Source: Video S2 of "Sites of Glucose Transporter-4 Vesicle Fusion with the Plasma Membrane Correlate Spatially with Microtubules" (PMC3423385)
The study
GLUT4 is a glucose transporter carried in vesicles that insulin sends to the plasma membrane of fat cells. The authors use live-cell total internal reflection fluorescence (TIRF) microscopy of cultured mouse 3T3-L1 adipocytes to examine how microtubules are arranged and behave near the cell surface, and how they relate to GLUT4 vesicle traffic.

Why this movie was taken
It is one of the recordings of microtubules during insulin treatment. An adipocyte expressing mCherry-tubulin (shown in greyscale), which labels microtubules, was serum-starved and then given 100 nM insulin at t = 0 min. TIRF illuminates only the thin region of the cell next to the coverslip, so signal depends on what lies close to the attached surface. Single panel, one frame per 10 s; the printed clock runs from -5.17 to 23.34 min, with negative times before insulin. Scale bar 10 µm.

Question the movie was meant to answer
Does insulin affect the microtubules visible near the attached surface of the adipocyte, in amount, shape or movement, and if so, when?

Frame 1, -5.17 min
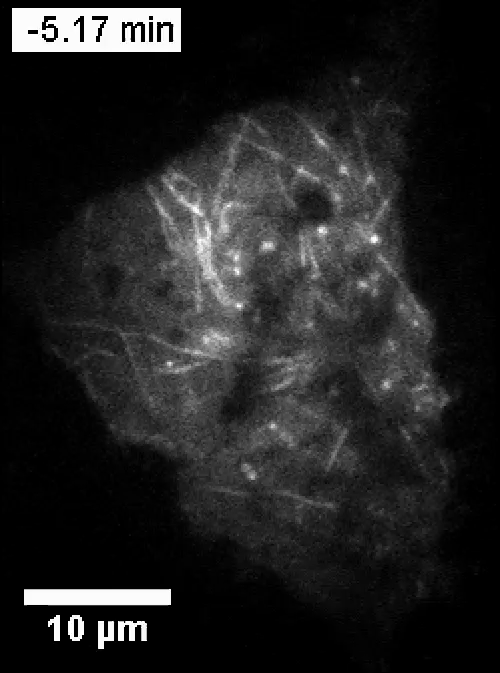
This serum-starved fat cell is in its basal state, about five minutes before insulin, with only a sparse set of microtubules lying against its attached membrane. Microtubules are hollow polymers of αβ-tubulin that grow and shrink at their ends and serve as tracks for kinesin and dynein. In adipocytes, GLUT4 is mostly held inside the cell until insulin, acting through PI3-kinase and Akt, sends its vesicles to the plasma membrane, and microtubules probably carry some of that traffic across the cortex. The experiment asks whether insulin also changes the tracks themselves.

Mostly short, separate mCherry-tubulin segments are seen, some straight and some curved, plus one thicker strand where several microtubules probably run together. Many segments end abruptly inside the cell, which may mean a true tip or a filament climbing out of the thin illuminated layer, so the full network is probably denser than this. The haze between them is probably unpolymerized tubulin. Compact bright spots could be microtubules seen end-on as they dip to the membrane, or tubulin aggregates; GLUT4 is not labelled here. The rounded dark areas probably mark lipid droplets that exclude tubulin, or membrane lifted off the glass. A single frame cannot show how dynamic these microtubules are.

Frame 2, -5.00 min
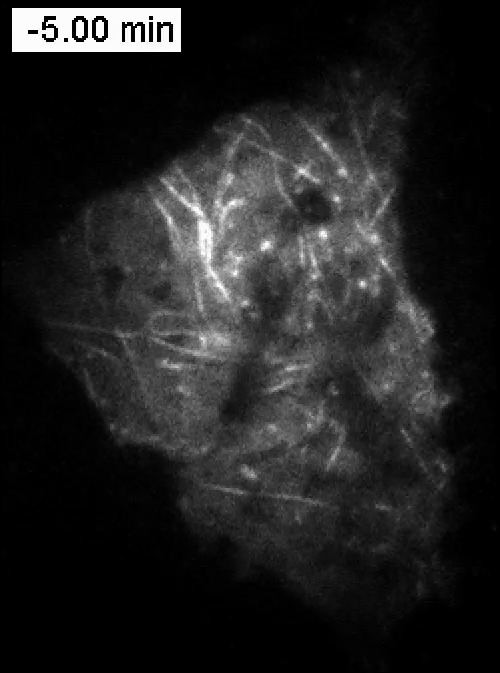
The microtubules are already moving and bending in the basal state, so insulin will have to be judged against a network that is not still. Within 10 s, curved microtubules form a narrow loop on the side of the cell left of its centre, where there was mainly a single gently sloping filament. The short straight rod in the lower half now has a hooked extension at its inner end. The loop involves several micrometres of filament, more than plus-end growth usually adds in 10 s in other mammalian cells. Existing microtubules therefore probably buckled, slid or settled into the illuminated layer, perhaps pushed by motors; the smaller hook could be growth or bending.

The thick strand and several long filaments keep their courses, so this is local remodelling. Several compact spots have dimmed or vanished, which for those favours mobile microtubule segments or ends over fixed tubulin aggregates.

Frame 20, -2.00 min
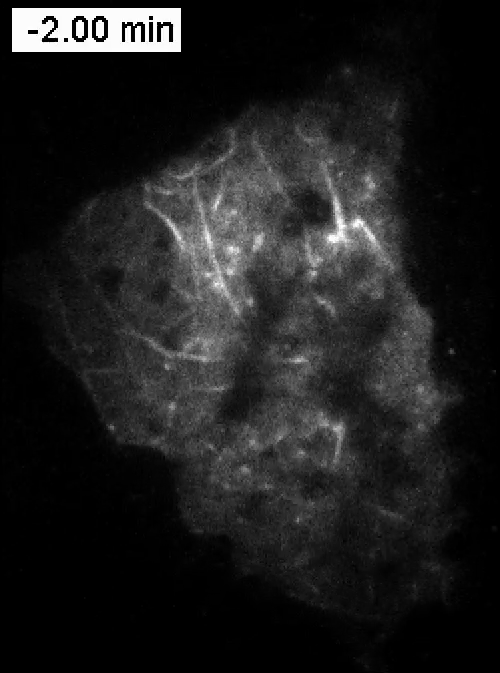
Without insulin, this adipocyte replaces much of its surface-near microtubule array within three minutes, and fewer filaments lie against the membrane at the end than at the start. The long straight microtubule in the lower cell breaks into pieces within about 30 s; one half stays in place until -3.00 min and is gone by -2.67 min, through depolymerization or by lifting out of the illuminated layer. The thick strand splays and thins to mainly one long filament, which supports it having been several microtubules. The narrow loop soon gives way to a single gently curved filament.

Meanwhile, a microtubule arcs along the upper-left margin, probably bending as it meets the cell edge. Beside the large dark spot, bright puncta precede two filaments that meet at a sharp angle, consistent with microtubules descending to the membrane there. The dark areas stay put, so the whole cell has not shifted. Overall brightness falls only slightly, so bleaching explains little of the loss and none of the rearrangement. This turnover is the baseline against which insulin must be judged.

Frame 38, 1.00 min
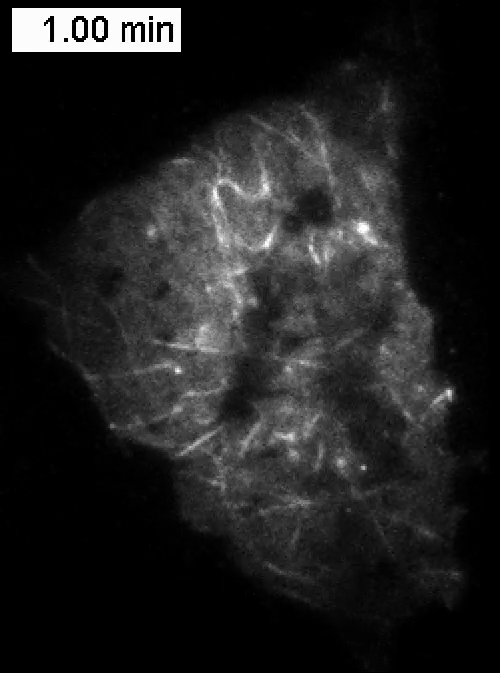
More microtubules lie against the membrane than three minutes ago, but most of this gain came before insulin, so it cannot be credited to the hormone. From about -1 min, long straight filaments return across the lower cell, and by 0 min several cross there and near the left margin. The earlier decline was therefore a fluctuation rather than a steady loss; growth along the membrane or settling into the illuminated layer could both explain the recovery.

The long filament left of centre holds its course until -0.33 min, thins, and is gone by 0 min, when a tight curl lies near its former path. By 0.33 min a bright filament beside the large dark spot has hooked over, and by 0.67 min strongly bent filaments form a wavy loop there, probably microtubules buckled by motors or by growth against an obstacle. The whole cell blurs at 0.50 min, probably a focus shift as insulin was added. The bending starts before this blur and within seconds of insulin, so it is probably a continuation of basal remodelling. In other work, Akt activation takes about a minute or more, so a clear insulin effect is not yet established.

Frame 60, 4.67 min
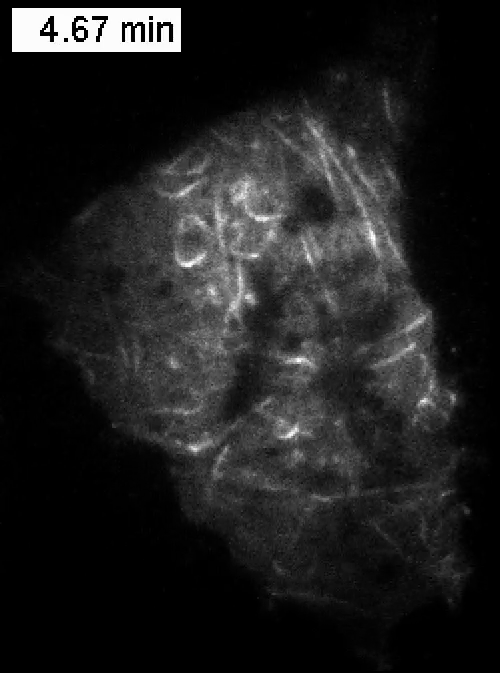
Between about 2 and 4 min after insulin, the adipocyte redistributes its surface-near microtubules, with long, straight filaments gathering along the right side while the left becomes sparser; the lower cell keeps most of its filaments. Beside the large dark spot, a short filament reaches deeper into the cell between 2.83 and 3.50 min and still reaches that far at 4.50 min. That fits growth along the membrane or settling into the illuminated layer. Near the right margin, a pair appearing by 2.17 min persists, so some microtubules are held there for minutes.

The wavy loop tightens into several curls, and a neighbouring small loop opens and closes while staying in place. Such curvature needs sustained force, probably from motors pushing filaments whose ends are held or blocked.

The timing fits insulin signalling, and the curling is more extensive than before. But bending preceded insulin. Total filament length in view has edged up, by roughly a fifth to two fifths over the minute around insulin addition, continuing a rise that began before it. The last frame is dim and soft, so its apparent losses are not reliable.

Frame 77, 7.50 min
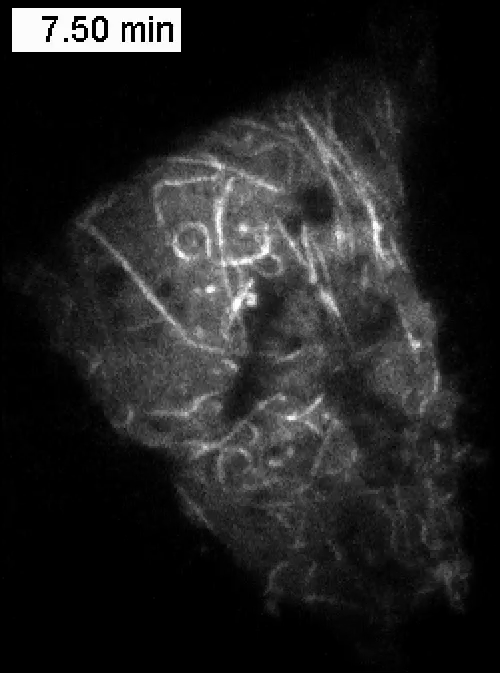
Between 5 and 7.5 min after insulin, the adipocyte holds more and longer microtubules against its membrane than at any earlier time point described, most clearly in its upper half. Total filament length is about one and a half to two times the pre-insulin average by 5.5 min and then stays level. Gain and loss still alternate: a long filament on the left is down to a short piece at 5.67 min, then reappears and by 7.50 min reaches the cell margin, through regrowth or settling into the illuminated layer. The filaments below the large dark spot persist and are joined by others.

The loop left of centre stays in place, so it is probably anchored, while its neighbour repeatedly changes shape. Near the upper-left margin, a hairpin becomes a small loop, then gives way by 7.00 min to long, angular filaments, perhaps as stored bending is released.

The lower cell loses its long crossing filament and keeps mostly short, curved ones. Of the right-margin pair, one is gone by 4.83 min while the other remains, fainter, past 5.5 min. Insulin may favour surface microtubules here, but the rise began before insulin and one cell cannot prove cause.

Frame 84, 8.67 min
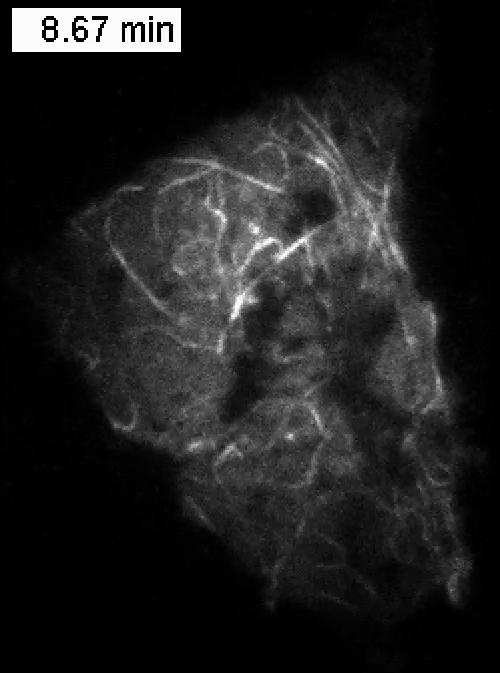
The adipocyte keeps rebuilding its upper surface array rather than simply adding microtubules. From the bright cluster beside the central dark area, a filament lengthens outward in steps between 7.67 and 8.34 min, at roughly 6 µm/min, crossing the inward-running filaments and reaching the edge of the large dark spot. This steady, directional advance fits plus-end growth along the membrane. At 7.84 min, however, its leading point is a sharp bend continuous with the neighbouring curl, so a buckled microtubule being pushed or slid forward is also plausible.

The curl itself becomes a tight S-shape, and at 8.34 min appears continuous with the loop left of centre, so both may belong to one buckled microtubule or bundle. The loop keeps its place throughout. The neighbouring upright filament kinks from 8.50 min, probably under compression.

The inward filaments below the large dark spot shorten or thin from 8.50 min, by shrinkage or lifting, while the long left filament bends away from the margin. The last frame is dimmer across the whole cell, so it does not show a real loss of microtubules; the array has held its level since 7.50 min while changing its members.

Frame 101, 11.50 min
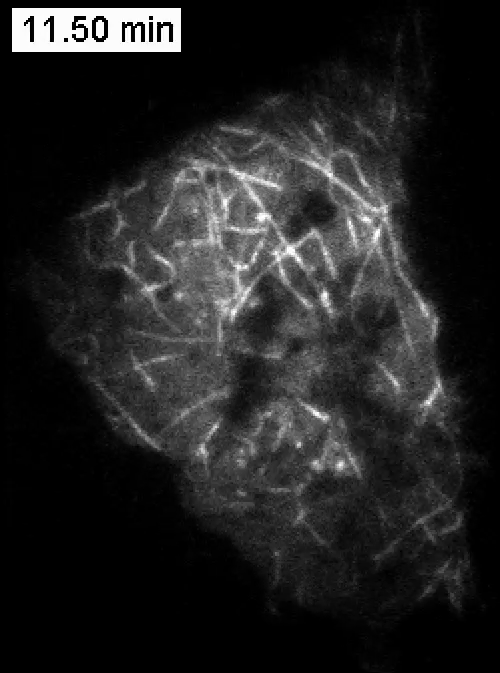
By 11.50 min the adipocyte holds its densest surface array so far, with many straight, crossing microtubules in the upper half. A filament crossing the one that advanced earlier extends from their junction toward the upper margin between 9.17 and 10.17 min, consistent with plus-end growth or with more of it settling against the membrane. The crossing then stays put, while filaments inward of it retreat and return by 11.50 min, so parts of the array persist as others turn over.

The loop left of centre holds its position until about 10.17 min and is lost by 10.50 min, after several minutes in one place, which supports temporary anchorage. Tight curls largely give way to straighter segments, probably as buckled microtubules relax or are replaced.

Straight filaments also appear by 11.00 min along the lower-left margin and in the lower right, and the left-central cell begins to fill from about 10 min, so the gain now reaches beyond the upper cell. This strengthens the case for a delayed insulin effect, although closer membrane contact could contribute.

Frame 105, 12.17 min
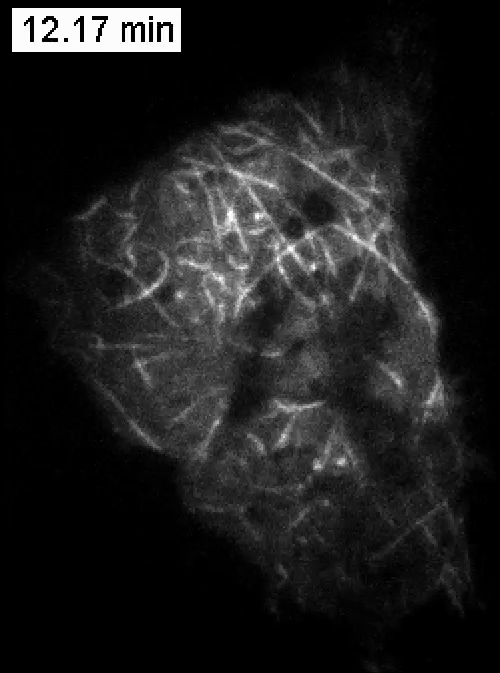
The adipocyte keeps its dense surface array but exchanges and bends individual microtubules within it, so the high level after insulin is being held by turnover, not by frozen filaments. On the right, the angular filament along the margin is down to a short piece at 11.84 min and gone by 12.00 min. Meanwhile another microtubule's inner end advances in each frame from 11.67 min, heading from the margin toward the central crossing at roughly 8 µm/min and leaving a smooth arc by 12.17 min. This stepwise advance fits plus-end growth, though sliding is possible. If it is growth, some plus ends point inward here, as they could in a network that is not simply radial.

The crossing and its long diagonal filament stay put. The brightest of the filaments running inward beside it has mostly gone by 11.67 min, while its neighbour remains.

Beside the central dark area, a filament folds into a hairpin at 11.67–11.84 min, then gives way to small curved pieces, and a wavy filament on the left becomes a single broad arc. Buckling forces therefore persist; the straightening noted earlier was local or temporary.

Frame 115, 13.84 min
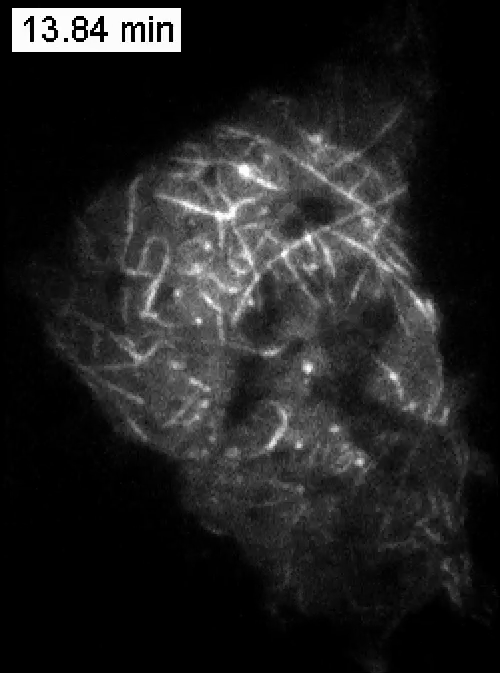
The adipocyte keeps its upper surface array dense while individual microtubules are still replaced and bent. The long diagonal filament through the central crossing is seen until 13.34 min, then is largely gone by 13.84 min, so even minutes-old filaments are not permanently held. The arched filament it crossed remains, and from 13.34 min a straight segment runs on from it to the right margin, through growth or settling against the membrane.

Near the central dark area, a thick hook shortens by 13.00 min and is replaced by a star of filaments at 13.50 min, whose left arm lengthens through 13.84 min. Local nucleation could make such a star, but the preceding hook makes overlapping or motor-gathered microtubules at least as likely.

The broad arc on the left folds between 12.67 and 13.00 min and becomes a hairpin, probably by compression. The lower-right straight filament, in place since about 11 min, shortens from about 13.00 min and has given way to short, bent pieces by 13.84 min, so gains there also turn over within minutes. Insulin has not stopped remodelling in this cell.

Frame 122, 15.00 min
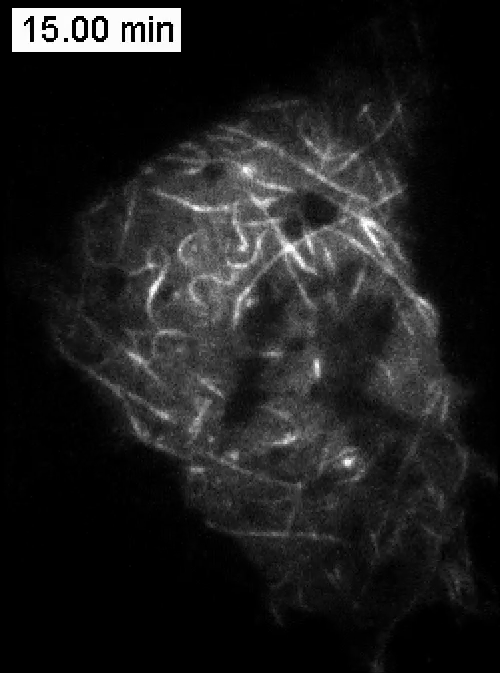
The adipocyte still keeps a dense upper array, but new long microtubules now reach into its previously sparse lower part. A filament starting near the lower-left edge is visible by 14.17 min, and its inner end advances frame by frame to about 15.00 min, at roughly 8–9 µm/min, as expected for inward plus-end growth, though sliding or settling could contribute. Long filaments also align with the lower-left margin, and another extends from there by 15.00 min.

The star comes apart from 14.17 min, leaving its left arm as a smooth arc. This favours transiently overlapping or gathered microtubules over a lasting nucleation site. By contrast, a bright node forms again by 14.50 min on the persistent arched filament, at the same place where the lost diagonal crossed it, now with inward-running filaments. The place thus outlasts particular microtubules, as it would at a crosslinked or cortex-attached spot, although repeated overlap is possible. Nearby, puncta and short pieces give way to rings and waves, while the left hairpin closes into a small loop and then opens into a hook, so buckling forces continue.

One compact spot in the central cell elongates into a rod by 14.84 min, supporting the idea that some spots are steeply angled microtubules.

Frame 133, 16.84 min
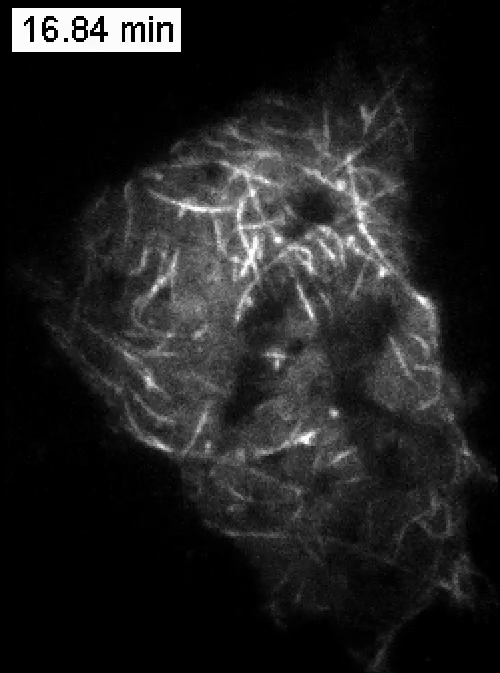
The adipocyte keeps its upper surface array dense nearly 17 min after insulin, but shifts it from rings and waves toward straighter, crossing filaments. The curls beside the central dark area dwindle between 15.34 and 16.17 min, while upright filaments meet the arched one there, making a new bright junction from 15.67 min. The node nearer the large dark spot comes apart at about the same time, having stayed in one place for some six minutes while its filaments were exchanged. Such sites are therefore longer-lived than most single microtubules here, though not permanent; nothing in this unlabelled junction shows whether it organizes filaments or is only where they overlap.

Along the arched filament, short inward-running microtubules multiply into a comb by about 16.17 min, then several curl into small hooks by 16.84 min. Growth or descent to the membrane could supply them; the hooks suggest renewed compression. The left hook loses its curved end by 16.50 min, and the long upper diagonal is cut to a short piece by 16.84 min.

In the lower cell, a long filament reaches toward the lower-right margin from 15.67 min, while the one from the lower-left edge fades. Insulin-era density therefore still rests on exchange.

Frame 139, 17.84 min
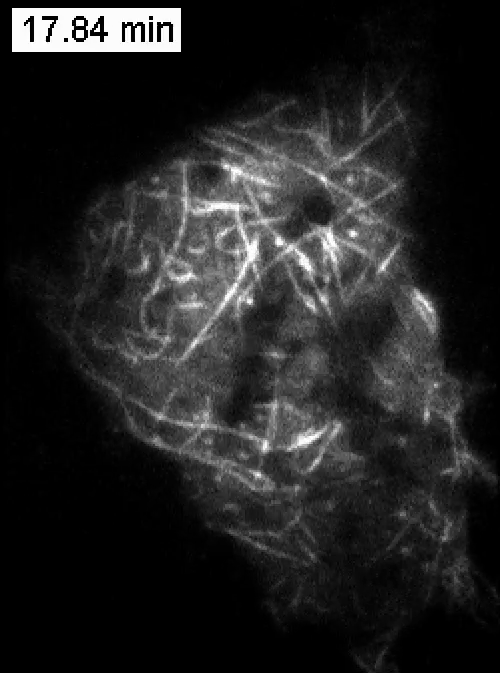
Nearly 18 min after insulin, the adipocyte is still sending microtubules inward along its attached membrane, and these now partly bridge the gap between the upper array and the sparser left-central cell. From the junction beside the central dark area, a straight strand advances in each frame from 17.00 to 17.67 min, then nearly stops. It is bright near the junction and fainter at the tip by 17.34 min, as if one microtubule grew ahead of others along a shared track, though sliding is possible. A second filament advances inward from the lower-left margin after 17.34 min, again fitting inward-pointing plus ends.

The comb's hooks give way to a fan of straight filaments, so compression there was temporary. Meanwhile, small rings and curved pieces appear between the new strand and a long upright filament to its left, so bending has shifted rather than ended.

The bright filament leading to the right margin breaks up or leaves the illuminated layer after 17.50 min, and filaments in the right-hand pocket largely disappear. Gains remain local and paired with losses.

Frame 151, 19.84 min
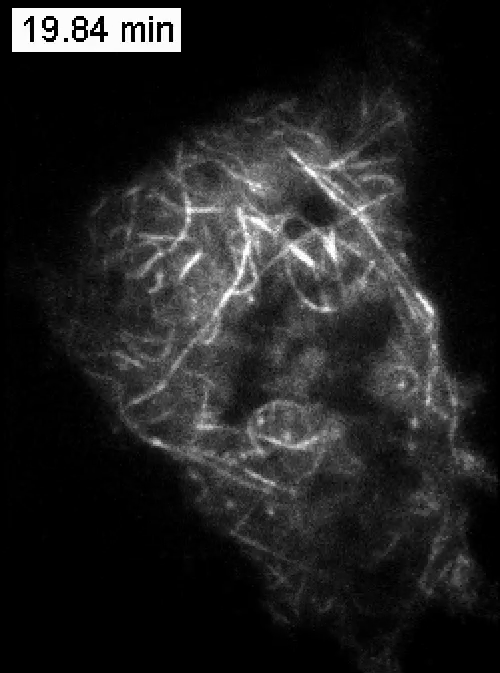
The adipocyte now links its upper array to its edges with long microtubules, while turnover continues elsewhere. The strand from the junction beside the central dark area resumes its advance, so its near-stop at 17.67 min was only a pause. It covers the last 4 µm in about 20 s and reaches the lower-left margin by about 18.17 min, a speed of roughly 12 µm/min that still fits outward plus-end growth, though sliding remains possible. Once there, it persists but becomes kinked and wavy, with small side loops, probably from compression or motor forces.

From the crossing beside the large dark spot, filaments lengthen along the right side and join the bright margin segment by 18.84 min. Several then run nearly parallel, perhaps because later microtubules follow the same path or settle beside it.

The inward fan bows, leaving a broad arc by 19.84 min. On the left, rings give way to upright filaments, then to new curls and short rods. In the lower cell, filaments outline a rounded area by 18.84 min, possibly bending around an organelle. Total filament length is around its highest so far from 18 to 20 min, about two to three times the pre-insulin average, but some upper filaments fade by 19.84 min and there is little further gain within this interval.

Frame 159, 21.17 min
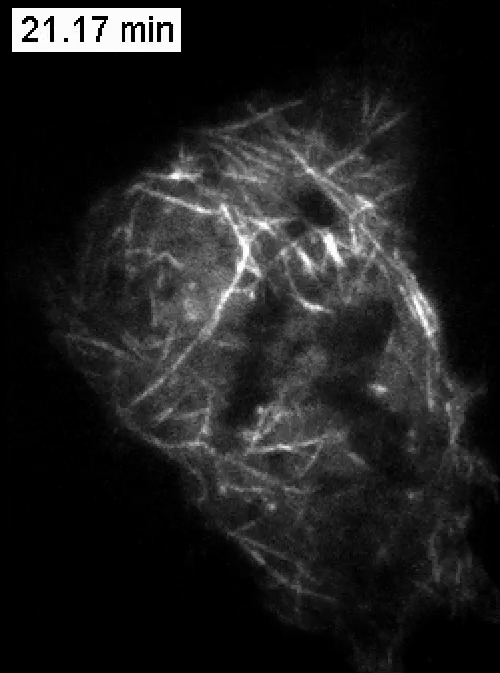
The adipocyte now connects opposite margins through one long-lived track at its membrane, while shorter microtubules around it turn over. On the left, the upright filament and its side branch go by 20.34 min, and a straight filament instead runs from the junction beside the central dark area toward the upper-left margin, reaching it by about 21 min. Growth or settling against the membrane could supply it. The strand from that junction to the lower-left margin persists and loses most of its side loops by 21.17 min, so its buckling was reversible.

Left-central rods and curls thin out, but new straight filaments appear along the upper margin. The right-side filaments briefly bow apart yet stay together as a group.

In the lower cell, the rounded outline shrinks to a small ring by 20.51 min and gives way to crossing straight segments by 21.01 min. This weakens my organelle suggestion and favours transient buckling. Long-range order thus survives without a clear net gain.

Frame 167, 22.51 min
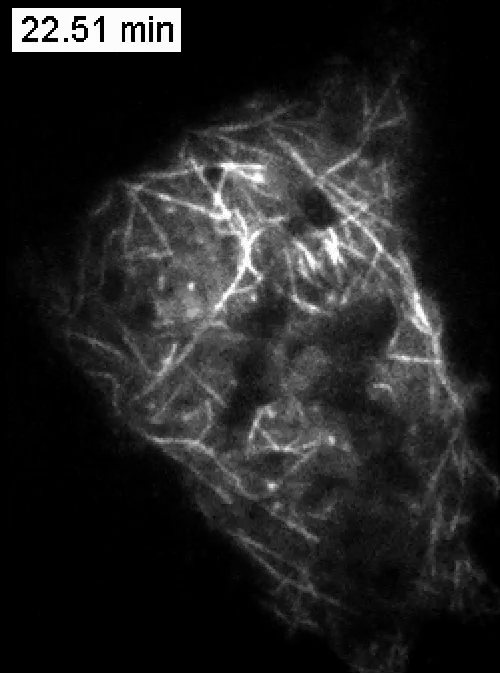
The adipocyte keeps its long-range framework more than 22 min after insulin, but reroutes it toward the upper margin. From the junction beside the central dark area, a filament reaches that margin by 21.67 min, and by 22.01 min another straight track runs along it from the left toward the large dark spot. Growth or settling against the membrane could supply both. The strand to the lower-left margin dims and kinks along its outer half by 22.51 min, so some of its microtubules have probably shortened or lifted away.

Below the large dark spot, thick bars resolve into a fan of thinner filaments by 22.34 min, probably as bundled microtubules splay and others join. The hooked filament to its right gives way to straight ones by 21.84 min, and a short branch enters the right-hand pocket from the margin by 22.17 min.

In the lower cell, long filaments extend inward from the lower-left margin, while a closed outline forms by 22.01 min and opens by 22.51 min, again favouring transient bending. Density stays high through exchange.

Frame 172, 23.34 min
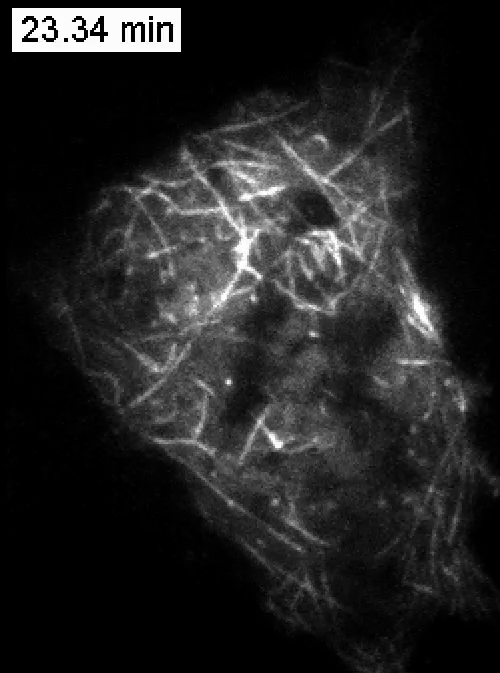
At the end of the recording the adipocyte still holds a dense surface array, but it breaks one of its long links. The filaments running from the crossing beside the large dark spot to the right margin draw back between 22.84 and 23.17 min, losing their middle stretch by rapid shortening or lifting, while the bright margin segment stays. The junction beside the central dark area persists, and its strand to the lower-left margin is straight again by 22.67 min, so the weakening I noted was brief.

Below the large dark spot, a curved filament comes to join the junction, then meets another at 23.34 min, enclosing the fan. A bright rod beside it lengthens from 23.01 min, by growth or settling, while the straight left filament becomes kinked, probably by compression.

Surface microtubules thus remain about two to three times as abundant, by total length in view, as before insulin. The increase was gradual, clear from about 5 min, and individual filaments still turn over and bend. This fits an insulin effect that builds over minutes, but one cell without an untreated control cannot prove it.

